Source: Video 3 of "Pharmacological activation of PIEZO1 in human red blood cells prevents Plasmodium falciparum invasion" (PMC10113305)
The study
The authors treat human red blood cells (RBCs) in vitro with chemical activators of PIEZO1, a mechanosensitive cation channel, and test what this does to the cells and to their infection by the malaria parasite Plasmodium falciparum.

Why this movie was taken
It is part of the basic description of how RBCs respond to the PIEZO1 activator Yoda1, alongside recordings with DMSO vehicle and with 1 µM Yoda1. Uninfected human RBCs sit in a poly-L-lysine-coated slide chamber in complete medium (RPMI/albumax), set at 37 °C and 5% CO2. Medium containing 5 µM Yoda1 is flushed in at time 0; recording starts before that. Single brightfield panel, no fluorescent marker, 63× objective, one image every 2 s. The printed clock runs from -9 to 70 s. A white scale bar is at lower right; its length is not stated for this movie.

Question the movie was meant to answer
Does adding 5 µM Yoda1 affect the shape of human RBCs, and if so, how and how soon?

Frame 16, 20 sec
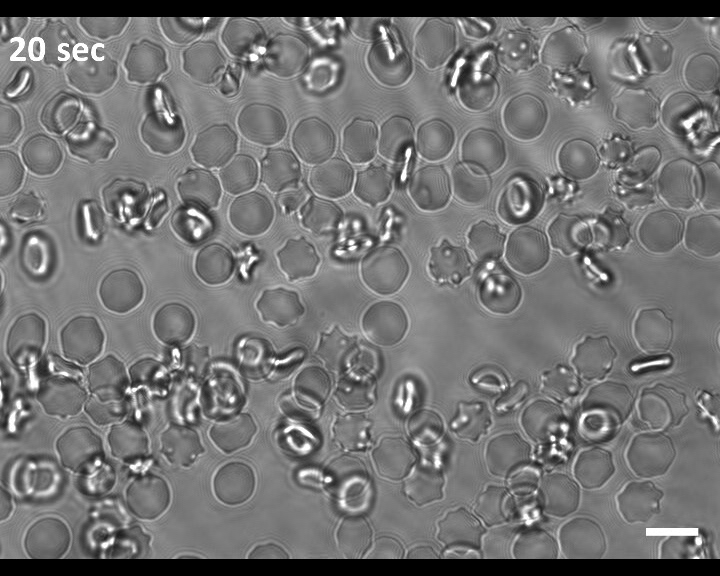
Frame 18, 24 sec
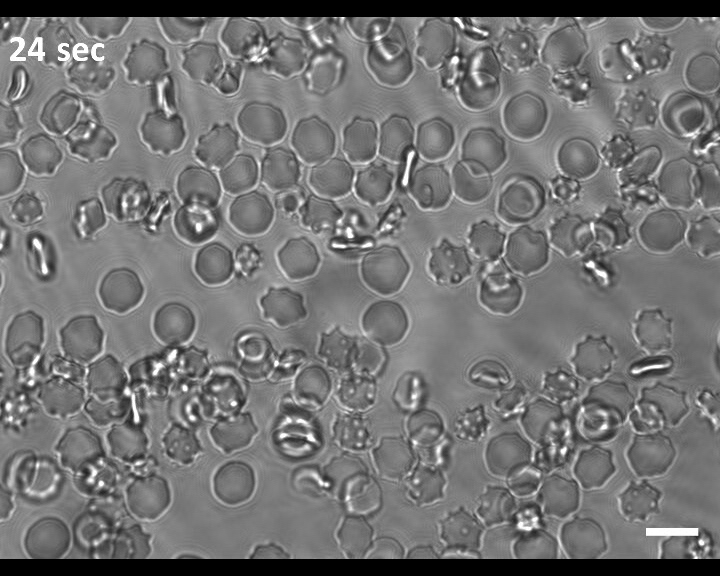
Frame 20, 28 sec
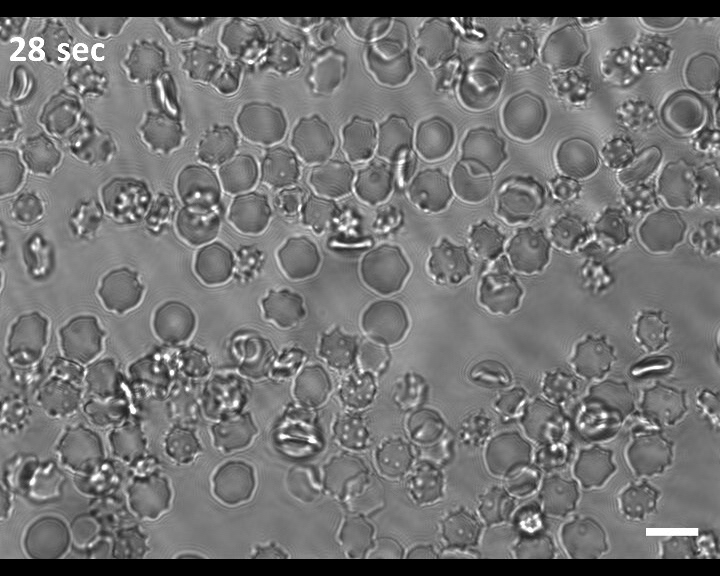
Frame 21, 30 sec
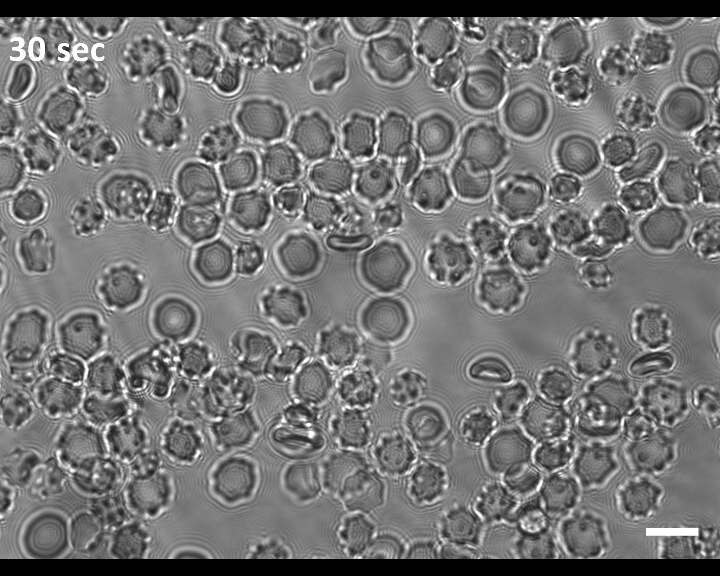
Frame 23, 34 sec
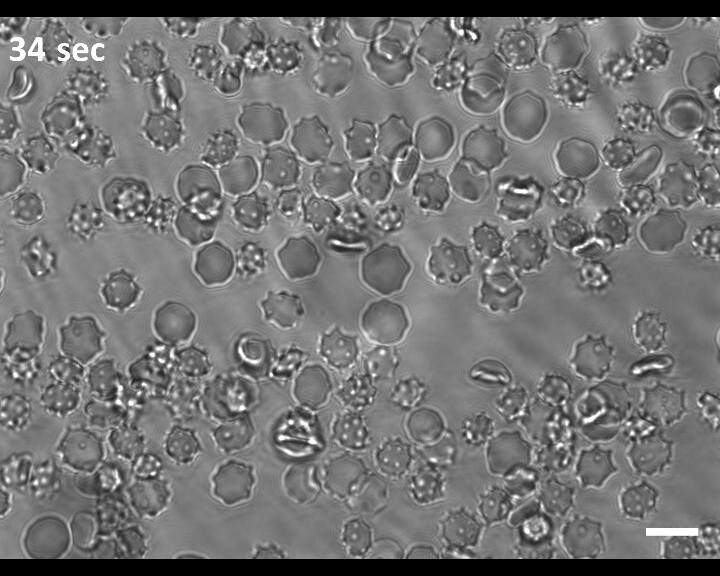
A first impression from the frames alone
One cell crenates, relaxes, waits, then crenates for good. This disc is polygonal at 16 to 18 s and scalloped at 20 s, flattens to blunt corners by 24 to 26 s, stays polygonal to about 38 s, then grows teeth at 40 s and facial bumps with a smaller footprint. A pre-scalloped neighbour keeps and sharpens its points over the same interval, so focus alone is a poor explanation. Inference: the first episode could be a brief calcium rise cleared by pumping or by PIEZO1 inactivation, or a fast bilayer-area effect, and the second could be delayed volume loss. Two phases in one cell would mean crenation has two separable drivers.

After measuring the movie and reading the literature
A red cell's teeth fade, then return
After a PIEZO1-activating drug was flushed in, one of eight clearly visible toothed red blood cells (and probably one partly hidden cell) mostly lost its first shallow teeth for about ten seconds and then grew teeth again at the same rim positions.

What cannot be tested comes first. The cause of this event is open: the movie has no calcium, volume or PIEZO1 control, one focal plane and one repeat, and the DMSO and 1 µM movies are sampled every 10 s, too slowly for a 6 s event.

What is seen is sound. One isolated disc at (298, 258) px is nearly round before drug, scalloped at 18-22 s, a blunt polygon from 24 s, and toothed again from about 34-38 s, ending as a bumpy echinocyte. Tooth amplitude goes from about 1% of radius to 4.6%, falls to 2.0%, and rises to 5.6%.

It is rare. Of 20 discs judged clean, 8 were toothed at 20-22 s. The target fell to 0.51 of its amplitude; the other seven stayed at 0.95-1.14, and the 12 smooth discs only rose. Three overlapped or rod-adjacent discs had falls of 0.51-0.71 and were excluded by eye.

Focus drifts here. Against my reading, six of the seven other toothed cells lose 10-33% at the strong defocus of frame 21. For it, the target's halo is unchanged between frames 16 and 18 while its teeth halve, and simulated defocus of either sign is too weak. A local lift of this rim remains possible.

The target's teeth return at the same angles (correlation 0.95, frame 16 to 24; different cells reach at most 0.64), and faint corners were there before drug (0.68-0.75). A second, partly covered cell at (198, 186) behaves alike: its upper arc is smooth in between, then matches its early profile at 0.77-0.84 against a null maximum of 0.46. But its frame 17 does not match (-0.36), and it had no detectable corners before. The other seven toothed cells show only 0.16-0.77, so site re-use is not a rule.

Two separate drivers are not required; one drive wavering near threshold would do. The episode follows a flow pulse at 14 s, so uneven delivery is my leading guess (42%), on timing alone. The paper's single-cell calcium traces show one peak at about 45-90 s, which weakens but does not exclude a cleared calcium rise.

The paper reports crenation within 30 s and recovery over hours, not this. The nearest opened paper shows reversible spiculation of single cells under ibuprofen over minutes. What is left is a seconds-long version in one, probably two, cells. Decisive test: fast DMSO and Yoda1 flushes with focus stacks and single-cell calcium, counting early teeth that fade.

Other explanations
Focus or local height change, about 20%. For: focus drifts over frames 18-24; 6 of 7 other toothed cells dip at frame 21. Against: equal halo in frames 16 and 18, neighbours keep teeth in 18-20, simulated defocus of either sign too weak. A local lifting or tilting of this rim cannot be excluded in one plane.

Outer-leaflet insertion of Yoda1, redistribution, then calcium-driven crenation, about 18%. For: seconds timescale; low-dose ibuprofen gives transient spiculation. Against: rare here; PIEZO1-null mouse cells showed no Yoda1 shape change, at unknown time resolution. Untested in this movie.

Brief calcium rise cleared by pump or inactivation, then volume loss, about 14%. Against: the paper's few single-cell Fluo-4 traces at 5 µM show one peak at about 45-90 s and no visible early dip; dehydration at 1 µM in this medium is reported only from 6 h. No calcium in this movie.

Contact or other chance disturbance, about 6%. The target is not touched in frames seen; the second cell IS overlapped by a settling cell throughout.

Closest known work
Nearest opened: PMC10288613 (passages). Under low-dose ibuprofen a single cell goes from disc to echinocyte and back, with spicules forming, merging and dissolving over about 8-20 min. Same: reversible spiculation in one cell. Left as new: a seconds-long loss and regrowth under a PIEZO1 activator, at the same rim angles, in 1 (probably 2) cells.
PMC4456639 (passages): Yoda1 drives mouse cells from disc to echinocyte to spherocyte, PIEZO1-dependent; one-way in the passages read.
PMC12384225 (passages): Yoda1/Yoda2 in human cells, response heterogeneity; no transient crenation in matched passages.
PMC9856108 (opened): no match for memory, spicule or crenation.
PMC10813235, PMC10365639: search openings only.
From memory, not verified: Furchgott, and Bessis and Prenant, on spicules reappearing at the same sites; not found in two searches. If right, the same-site part is already known.

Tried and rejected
Defocus alone: not sufficient, though it flattens teeth at frame 21 in most toothed cells.
Falling traces at (213,262) 0.57, (435,138) 0.51 and (578,158) 0.71: as large as or close to the target's, but excluded by eye as overlap or adjacent rod. This is a judgement, and excluding them matters to the count. (640,502) and (181,443): teeth moved onto the face, not lost.
Simulation of one defocus sign failed in a check (edge flipped) and was corrected in a check.
Automated search in DMSO and 1 µM: too slow to count as absence. In the main movie the first ranking did not list the target in its top seven; a score built around the reported frames ranked it third of 75 tracked contours, many overlapped.
General re-use of tooth sites: not supported by the other 7 toothed cells (0.16-0.77).

